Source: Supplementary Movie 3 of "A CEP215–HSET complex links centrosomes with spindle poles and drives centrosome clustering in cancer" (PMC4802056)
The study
The authors use gene targeting in the chicken B cell line DT40, together with proteomics and human and mouse cell lines, to ask what CEP215 and the minus end-directed kinesin HSET do at centrosomes and spindles in mitosis.

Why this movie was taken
It belongs to a set following mitosis live in wild-type and mutant DT40 cells. This cell is CEP215ΔHBR: both CEP215 alleles lack an internal segment (amino acids 468-665) that includes the region named HBR, for HSET-binding region. It expresses GFP-EB3, which marks growing microtubule ends; it is shown in greyscale, brighter meaning more signal. Single panel, no drug treatment stated. Spinning-disc confocal at 40 °C, z-steps of 1.5 µm; stated interval 5 min per frame, though some frames of the file appear to be repeats. The red clock (h:min:s) runs from 00:00:00 to 02:55:00 in the last usable frame. No scale bar.

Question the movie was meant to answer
How does mitosis proceed in this mutant cell, and how do its centrosomes and spindle behave over time?

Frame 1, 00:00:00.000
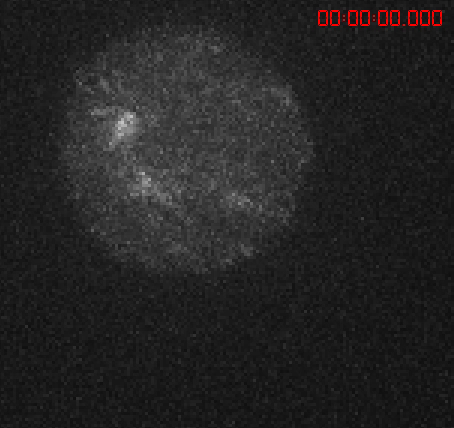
A DT40 B cell builds its mitotic spindle from two centrosomes, each a centriole pair in a matrix that nucleates microtubules. As the cell enters mitosis, the centrosomes gather more matrix, move apart and send out dynamic microtubules, while motors bundle and focus the minus ends into two poles. HSET, a minus end-directed kinesin-14, crosslinks and slides microtubules, and CEP215 helps organise the matrix and, in other work, binds HSET to bridge centrosomes and spindle poles (PMC13159102). In this cell CEP215 lacks the segment containing the HSET-binding region, so the movie probes what happens when that link is probably lost. GFP-EB3 rides growing plus ends, so it brightens wherever many microtubules grow, including around centrosomes, but it does not mark centrioles directly.

The cell is round, as DT40 cells are even in interphase, and has no bipolar spindle yet. Its strongest microtubule-organising site lies off-centre, about halfway out to the cortex, with short rays spreading toward the cell edge like a small aster. A weaker, elongated focus sits nearby, and a fainter patch lies farther across the cell. The two stronger foci are probably separating centrosomes before or around mitotic entry; the third could be another nucleation site or merely a microtubule bundle. Without a DNA marker, the exact stage remains uncertain.

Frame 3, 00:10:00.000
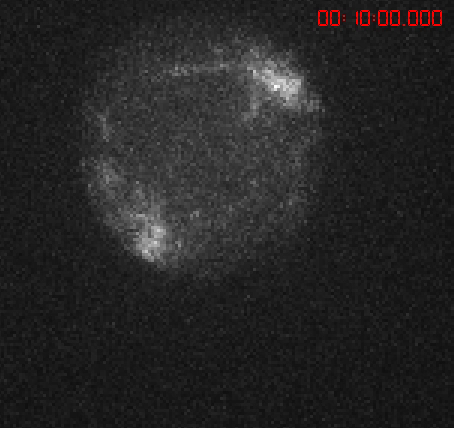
The cell has moved its two main microtubule-organising centres to nearly opposite sides and increased microtubule growth around them, as expected of centrosomes maturing and separating in prophase. The foci were about a quarter of a cell diameter apart; two larger, brighter GFP-EB3 asters now sit close to the cortex, most of a diameter apart. Their paths fall between frames, so I can't match each aster to an earlier focus.

From one aster, microtubules run along the border of a broad, dim central region and another short bundle points inward. That region is probably the nucleus, still intact or just breaking down, since no spindle fibres cross it. In other cells, Eg5 slides centrosomes apart while dynein at the nuclear envelope and cortex pulls on them; both probably act here. If these are the centrosomes, the mutant CEP215 still permits separation and robust nucleation. The faint third patch is gone, so it was more likely a transient bundle or out-of-plane structure than a lasting pole.

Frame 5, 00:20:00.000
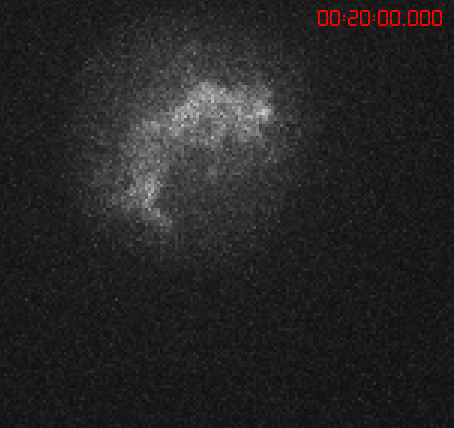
The cell has probably entered prometaphase, with its two asters merging into one spindle array. Growing microtubules no longer cluster at two cortical sites. They now form a continuous, curved GFP-EB3 band running through territory that was dim ten minutes ago, which suggests the nuclear envelope has opened and microtubules from both sides have met and been crosslinked. The band's ends lie away from the cortex and about 30% closer together than the asters were, as in other cells when motors and kinetochore attachments draw separated centrosomes into a spindle.

The array still bows around one side of a dim area, perhaps unaligned chromosomes or spindle lying out of plane. One end keeps a compact bright spot, probably a centrosome; the other is a diffuse, hooked streak without a clear focus. Weak pole focusing would fit impaired CEP215-HSET coupling, but early prometaphase spindles are often irregular, so this isn't yet evidence of a defect.

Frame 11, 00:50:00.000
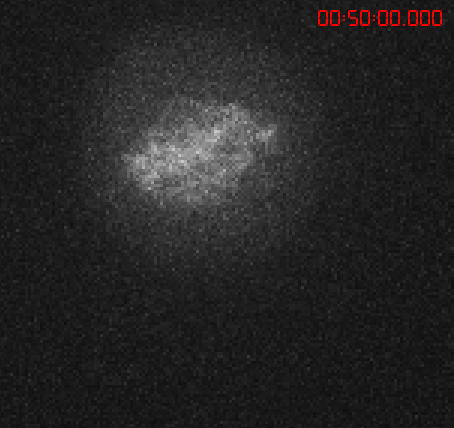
The cell has filled in its spindle, but one centrosome now sits outside it rather than at a focused pole. The bowed array first became a broad body of growing microtubules, so its earlier curvature was probably a passing prometaphase stage. By 40 min a compact GFP-EB3 focus stood well outside that body on a thin microtubule bridge. Now the focus and body are closer together, with only a shallow dip in signal between the focus and a broad, blunt spindle end. The link therefore looks weak and elastic, not broken. The opposite end has no comparable outlying focus.

If the focus is a centrosome, it still nucleates microtubules, and the weak step is anchorage. CEP215-bound HSET probably crosslinks centrosomal microtubules to spindle fibres; without that link, cortical dynein could pull the centrosome outward. The body persists probably because chromatin- and augmin-driven nucleation, with NuMA–dynein, sustain it. Tilt could change the apparent spacing. No anaphase is visible about 30 min after probable envelope breakdown by the clock. In the study's wild-type movie the cell has already elongated in probable anaphase within 20 min of having no spindle. Here each image is held for at least two clock steps, so if images were really taken every 5 min, only about 15 min have passed and delay isn't yet certain.

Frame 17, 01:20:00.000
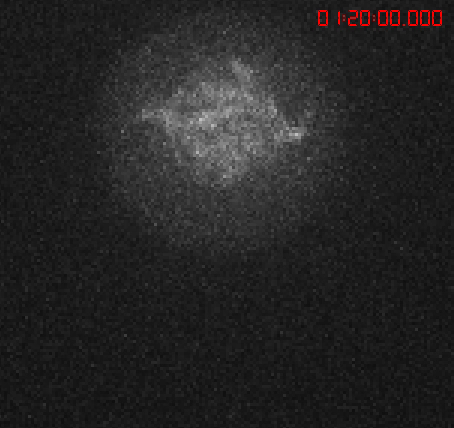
The cell is still holding in mitosis with an unstable spindle, and the weak attachment now seems to affect both ends. The body of growing microtubules has widened by about a fifth, from an oblong to a rough diamond, with no anaphase about an hour after probable envelope breakdown by the clock, or about half that if images were taken every 5 min. A compact GFP-EB3 focus appeared at the end that had lacked one by 60 min and stood out at the tip by 70 min; now that end is a thin, dimmer point. The opposite focus was drawn out on an arm, became hard to distinguish, and now again sits beyond the body on a short stalk. This back-and-forth fits a stretched, fluctuating tether rather than complete detachment, though tilt also contributes, since the axis has turned by about 20°.

A third bundle now juts from the side: perhaps splayed fibres or an extra pole. Without CEP215-bound HSET, minus ends are probably poorly gathered. Unstable kinetochore attachments could keep the spindle checkpoint active, but neither is labelled here.

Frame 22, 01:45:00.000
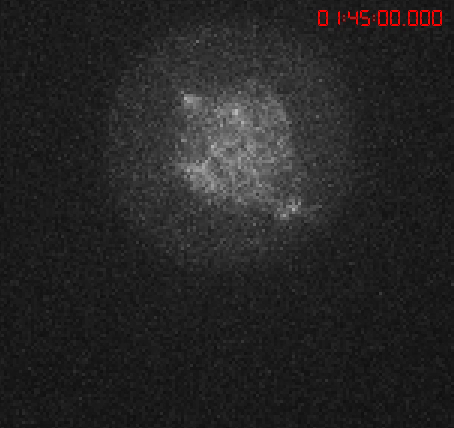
The cell remains in mitosis without visible anaphase, about 85 min after probable envelope breakdown, and its centrosomes are now poorly integrated into the spindle at both ends. By 01:30 a compact GFP-EB3 focus lay beyond a rounded body of growing microtubules on each of two opposite sides. The pair has swung by roughly 40° while staying about as far apart, perhaps because cortical dynein pulls on astral microtubules. One focus now sits against a corner of the body; the other remains outside, looks doubled, and has a faint ray toward the cortex. That doubling could be matrix fragmentation, separating centrioles or noise.

The side bundle is gone, so it was probably transient rather than a stable extra pole. A broad concentration of growing microtubules now sits at a corner well off the line between the foci. It may be a centrosome-free gathering of minus ends, which would mean that the spindle is organising partly independently of its centrosomes, as expected if CEP215 can no longer recruit HSET to join them. Tilt and unlabelled chromosomes leave the true spindle axis uncertain.

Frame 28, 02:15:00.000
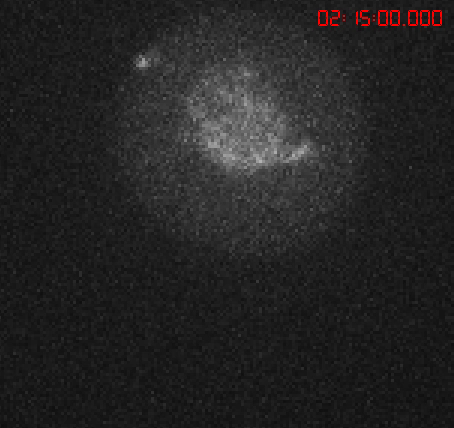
One centrosome now appears to have come off the spindle altogether, the clearest separation so far. At 01:55 its end was only a pointed corner of the body; by 02:05 a dim GFP-EB3 focus stood outside on a thin, curved bridge. At 02:15 it sits at the cortex, about a quarter of a cell diameter from the body, with no visible bridge. The tether probably stretched and then failed or thinned below detection, plausibly because cortical dynein pulled on astral microtubules that CEP215-bound HSET could not anchor to spindle fibres. A fibre out of plane could still link them.

The other centrosome remains connected, its focus now drawn into a short streak joining the body. The body keeps its growing microtubules, supporting centrosome-independent nucleation. No anaphase is visible about 115 min after probable envelope breakdown.

The doubled focus soon looked single, so lasting fragmentation is unlikely, and the off-axis corner concentration did not persist as a distinct pole.

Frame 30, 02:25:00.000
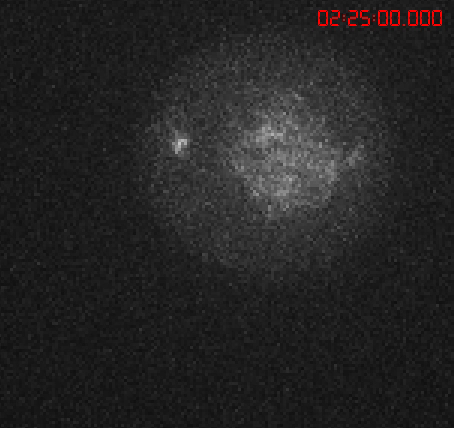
The detached centrosome stays off the spindle, and the other one now seems to be loosening too. The first GFP-EB3 focus is still about a fifth of a cell diameter from the body, with no visible bridge. It is brighter, with faint rays toward the nearby cortex, so it still supports microtubule growth and the defect looks like lost anchorage rather than lost nucleation. It lies about an eighth of a cell diameter further inside the cell than before, so its contact with the cortex was not fixed. The opposite centrosome, previously a bright streak joined to the body, is now a dim streak just outside it; a change of focal plane could exaggerate that separation.

Both foci have turned together by roughly 25°, at nearly constant spacing. With one uncoupled, rolling of this non-adherent cell may explain that better than spindle rotation. The body is rounder and fainter, with two broad patches of microtubule growth but no clear poles or anaphase about 125 min after probable envelope breakdown by the clock, or about an hour if images were taken every 5 min. The patches alone don't indicate chromosome separation.

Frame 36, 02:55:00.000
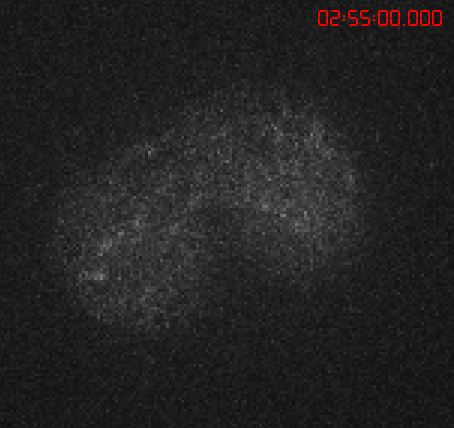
The cell has left its long mitosis and is dividing. At 02:35 a compact body of growing microtubules remained, with a GFP-EB3 focus beyond each side. The second focus was across a dim gap, so it had indeed loosened, while the first had faded to a faint patch near the cortex. By 02:45 the body had dispersed into a sparse, cell-wide network and the cell was slightly longer. Elongating wild-type and other mutant cells in the same study look similar just before furrowing, so this is probably anaphase or just after it. In the wild-type cell, though, a bright focus sits at each end; here neither end has one. In the next image the cell has two lobes, with a deep cleft on one side and a broad bridge on the other.

This order fits APC/C activation, falling Cdk1 activity and spindle disassembly, followed by RhoA-driven furrowing. By the clock it comes about 2.5 h after probable envelope breakdown, or about 80 min if images were taken every 5 min; either is much longer than the roughly 25 min the wild-type cell takes to furrow. The checkpoint was probably satisfied late, but slippage is possible because chromosomes aren't labelled. The one-sided furrow may reflect an off-centre spindle, or tilt. Neither lobe has a clear aster, only a short streak of growth in one, so equal inheritance of chromosomes and centrosomes, and completed abscission, remain unproven. Poor centrosome anchorage may have contributed to the delay, but it did not prevent mitotic exit.

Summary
A mitotic cell couples two modules: centrosomes, which nucleate microtubules, and a spindle, which motors and chromatin can also build. CEP215 probably helps join them by recruiting HSET, which crosslinks centrosomal microtubules to spindle fibres. In this mutant cell, two asters separated by 00:10 and joined a curved spindle array by 00:20, probably after envelope breakdown. The spindle filled in, but by 00:40 one GFP-EB3 focus, probably a centrosome, stood outside it on a thin bridge. Attachment then fluctuated: foci lay beyond both sides by 01:30, and at 02:15 the opposite one sat at the cortex with no visible bridge, possibly pulled there by dynein. By 02:35 the focus that had first moved out was also across a dim gap. The spindle body kept growing microtubules until then, so it probably did not need tightly attached centrosomes. It dispersed by 02:45 in a slightly longer cell, probably at anaphase, and at 02:55 the cell was two-lobed and furrowing. That is about 2.5 h after probable envelope breakdown by the clock. But the file holds only 19 different images, each shown for two or three clock steps; at the stated 5 min per image the real time would be about 80 min.

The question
The movie answers this partly. The mutant cell separates its centrosomes (00:10) and assembles a spindle (00:20), but the centrosomes are poorly anchored (00:40, 01:30) and apparently detach, most clearly at 02:15 and 02:25. The spindle persists with blunt, shifting ends, and the cell begins to divide only after a long mitosis (02:45–02:55). The study's wild-type cell keeps a bright focus at each pole and furrows about 25 min after having no spindle, so mitosis here is long even if the clock runs twice too fast. Centriole and DNA markers are missing, so the identity of the foci, chromosome alignment and anaphase remain uncertain, and tilt could exaggerate gaps. One mutant cell beside one wild-type cell cannot prove that the deletion caused the detachment or delay, that one caused the other, or that HSET loss explains them.

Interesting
First, attachment fluctuated before it failed, and the centrosome that left first was not the one that strayed farthest. One focus was out on a bridge at 00:40, closer in at 00:50, on a stalk at 01:20, against the body at 01:55 and across a gap at 02:35. The opposite focus stood out at 01:30, was back against the body by 01:45, and reached the cortex at 02:15. This could mean that weak crosslinks repeatedly break and reform under cortical pulling. I am moderately sure of the fluctuation and of the matching, which assumes the pair turned by no more than about 35° between images; I am less sure of the cause. Faster imaging with centrin and tubulin markers, with and without dynein inhibition, would test it.

Second, the separated focus was bright, with faint rays, at 02:25 but at about a third of that brightness at 02:35, while the other focus did not dim. It may lose matrix or nucleating activity once uncoupled, or simply leave focus. Confidence is low; full-volume imaging of γ-tubulin and centrin would distinguish these.

Third, the 02:55 cleft is deep on one side only. An off-centre spindle could deliver furrow-inducing signals unevenly; tilt is an alternative. I am fairly sure of the shape, unsure of the cause. Three-dimensional imaging of DNA, active RhoA and membrane would test this and show whether both daughters inherit centrosomes.

